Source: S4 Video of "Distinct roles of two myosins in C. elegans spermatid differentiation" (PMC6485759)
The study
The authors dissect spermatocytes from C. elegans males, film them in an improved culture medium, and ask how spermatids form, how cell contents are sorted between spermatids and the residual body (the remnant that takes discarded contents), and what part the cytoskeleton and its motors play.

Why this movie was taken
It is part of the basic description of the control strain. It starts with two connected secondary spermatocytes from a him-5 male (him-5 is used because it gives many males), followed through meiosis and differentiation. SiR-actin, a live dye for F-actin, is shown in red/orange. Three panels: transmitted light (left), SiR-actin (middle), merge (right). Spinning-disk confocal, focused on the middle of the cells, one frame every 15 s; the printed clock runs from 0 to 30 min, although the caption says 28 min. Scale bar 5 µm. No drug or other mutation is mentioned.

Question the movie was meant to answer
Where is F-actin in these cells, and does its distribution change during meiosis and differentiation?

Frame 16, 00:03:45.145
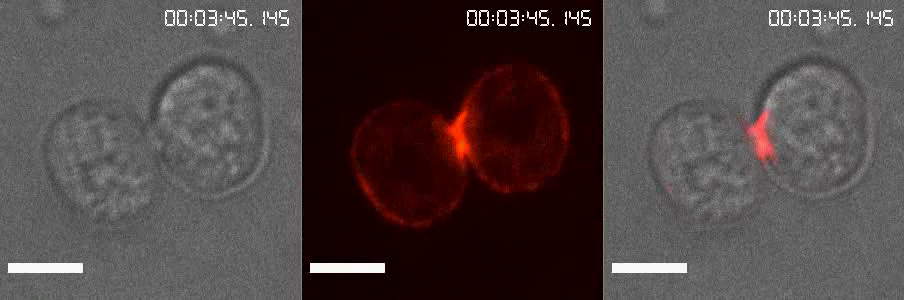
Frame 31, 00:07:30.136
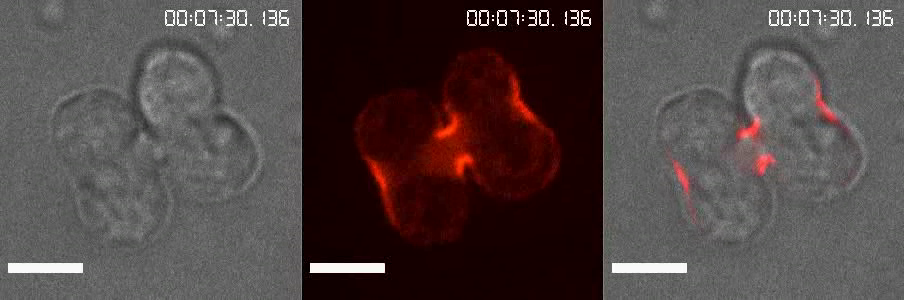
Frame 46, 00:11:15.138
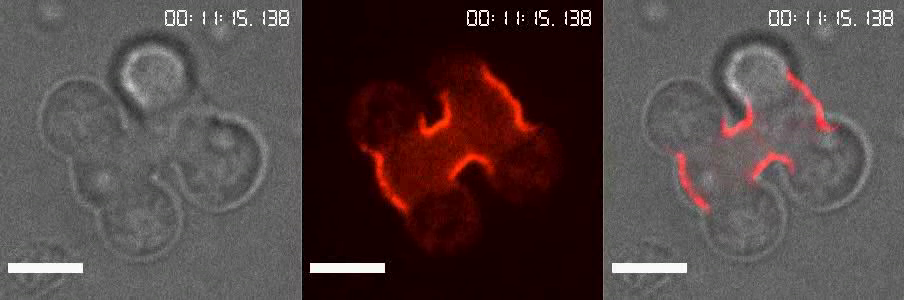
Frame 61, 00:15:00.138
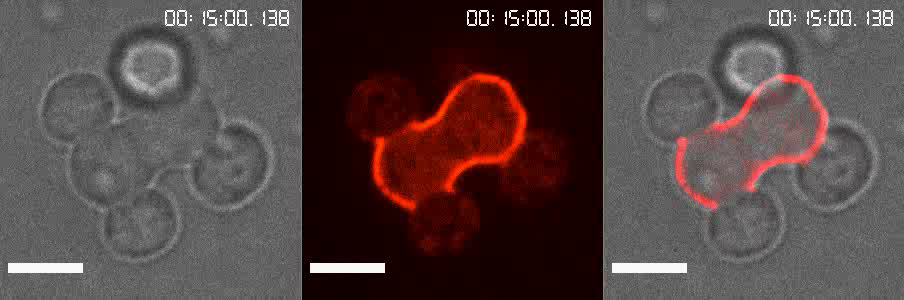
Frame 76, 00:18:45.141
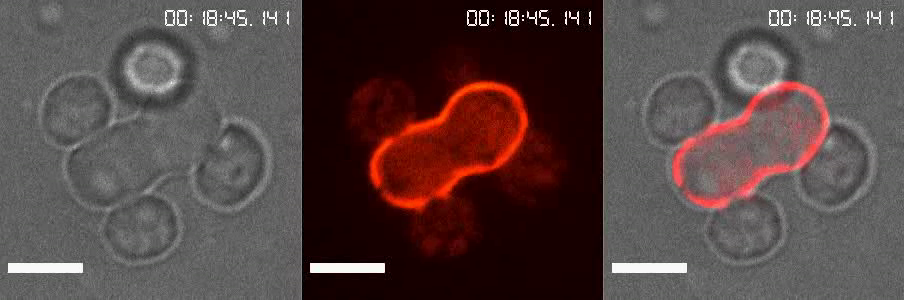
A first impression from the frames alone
The F-actin territory has a sharp edge at the open necks minutes before cortex closes them. Frames: diffuse SiR-actin fills the centre from about 6.75 min and by 8.5-11 min stops abruptly at lines joining the free ends of the cortical arcs. The lobes stay dim although no bright cortical line crosses the necks. On the left half this lasts until about 17-18 min. Established: open cytoplasm should let soluble actin mix. Inference: sorting precedes scission and may rest on a crosslinked actin gel, exclusion by packed FB-MOs and mitochondria, or local assembly with depolymerisation in the lobes. Out-of-focus residual body cortex could add to the haze but would be less likely to give such a well-placed edge.

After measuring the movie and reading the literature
Cell contents sort before the dividing neck closes
In one filmed pair of worm sperm-forming cells, actin-rich contents already end at a fairly narrow edge at three necks that have no actin cortex across them, as ribosomes do in another movie; the paper already says contents are sorted before the necks seal.

Limits first: one cell pair, one focal plane, three measurable necks; no membrane marker, no z-stack, and no SiR-actin movie of spe-15 was tested. The cause of the edge is therefore untested.

When worm secondary spermatocytes finish meiosis II, a residual body grows between the spermatids and takes unwanted contents. The first reader noticed that diffuse SiR-actin stops at necks that cortical actin does not yet cross.

The edge is real in 3 of 3 measurable necks, but later than stated. Signal falls 1.5-2.8 fold from centre to lobe at 9:15 and 1.9-2.3 fold at 11:15, while the chord between cortical arcs is no brighter than the interior. At 11:15 the step lies within 0.2 um of that chord. Against the reader, 2 of 3 necks show no difference at 6:45; at 8:15 the haze is graded and ends short of two necks; on the left the edge stays 1.1-1.8 um wide to about 10:15. It is near the resolution limit (cortex FWHM about 0.7 um) only from about 11:15, and a rim begins within a minute or two. The territory expands and sharpens rather than being held at a fixed line. The right neck closes by about 14 min, the left ones at about 17-18 min.

Ribosomes also end at open necks, in 4 of 4 profiled in one movie, though two fall gradually and tongues follow the cortex. Mitochondria lie in the lobes. In one spe-15 movie, 2 of 2 cells form a central ribosome territory that later becomes patchy; lobes and cortex keep ribosomes. The best explanation, about 55% and partly inferred, is an interface between an organelle-filled lobe and a ribosome- and filament-rich residual body. Transmitted texture did not confirm it, and the granule test did not support in-plane haze. A SPE-15 band at the necks later may maintain the boundary, and its presence at the time of the actin edge is not excluded. SiR-actin labels filament; soluble actin was not seen, so the premise that it should mix is not contradicted.

The paper carries most of this: sealing occurred when all the actin had moved into the residual body, ribosomes segregate during expansion, and SPE-15 with F-actin may be a barrier. Fig 1F shows what looks like this cell with bright centre and open necks; Fig 7 draws sorting before closure. S4 Fig, which is relevant to closure, was not opened because calls ran out. Reviews opened describe the same partitioning. What remains is a measured edge in one cell pair: a useful detail, not a new finding.

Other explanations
1. SPE-15/F-actin barrier at the neck (about 20%). For: proposed by the paper; in S14 SPE-15 at the 2 necks profiled of 1 cell is about 5-7 times the RB interior by frames 55-60; NMY-2 enters spermatids in spe-15. Against: an incomplete ribosome edge forms in spe-15; at S14 frames 42-46 enrichment is only about 1.5-2 fold; no F-actin line at the main movie's necks at frames 38-48. Movies cannot be aligned exactly in time, so a barrier at the actin edge stage is not excluded.
2. Local filament assembly in the RB with disassembly in the lobes, or directed transport (about 12%). Not separable here.
3. Out-of-focus RB cortex (about 10%). One plane; the granule test for in-plane haze showed no dip at frames 37-60, which does not support in-plane haze. A contribution is likely.
4. Membrane already across the necks (about 3%). None seen by eye in transmitted light; arcs 3.7-4.7 um apart at frames 38-46; no membrane marker.

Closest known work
PMC6485759 (opened, passages): the source; sorting then sealing, and a proposed barrier. Left as additional: position, width and timing of the diffuse edge at 3 necks of 1 cell pair, not a new finding. PMC8021524 (opened, passages; review): ribosomes, actin and microtubules go to the RB, mitochondria and Golgi-derived organelles to sperm; no edge. PMC9713428 (opened, passages; Auanema): a 'partitioning stage' with asymmetric partitioning, citing Ward 1981, Kelleher 2000 and Winter 2017 (none opened). Search openings only: PMC11040104, PMC5031758, PMC13645734 (read refused, no calls left).

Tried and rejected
Refractile-granule test for in-plane haze: no dip at frames 37-60; later dips are confounded by nearby cortex. Transmitted texture as organelle marker: no clean step. LL fits at frames 30 and 34 did not converge. S12 percentiles do not isolate lobes and are display-clipped, so only the images were used. Repeated frames and saturation do not explain the edge. Hand-picked tips were not repeated by a second picker or an automatic method.

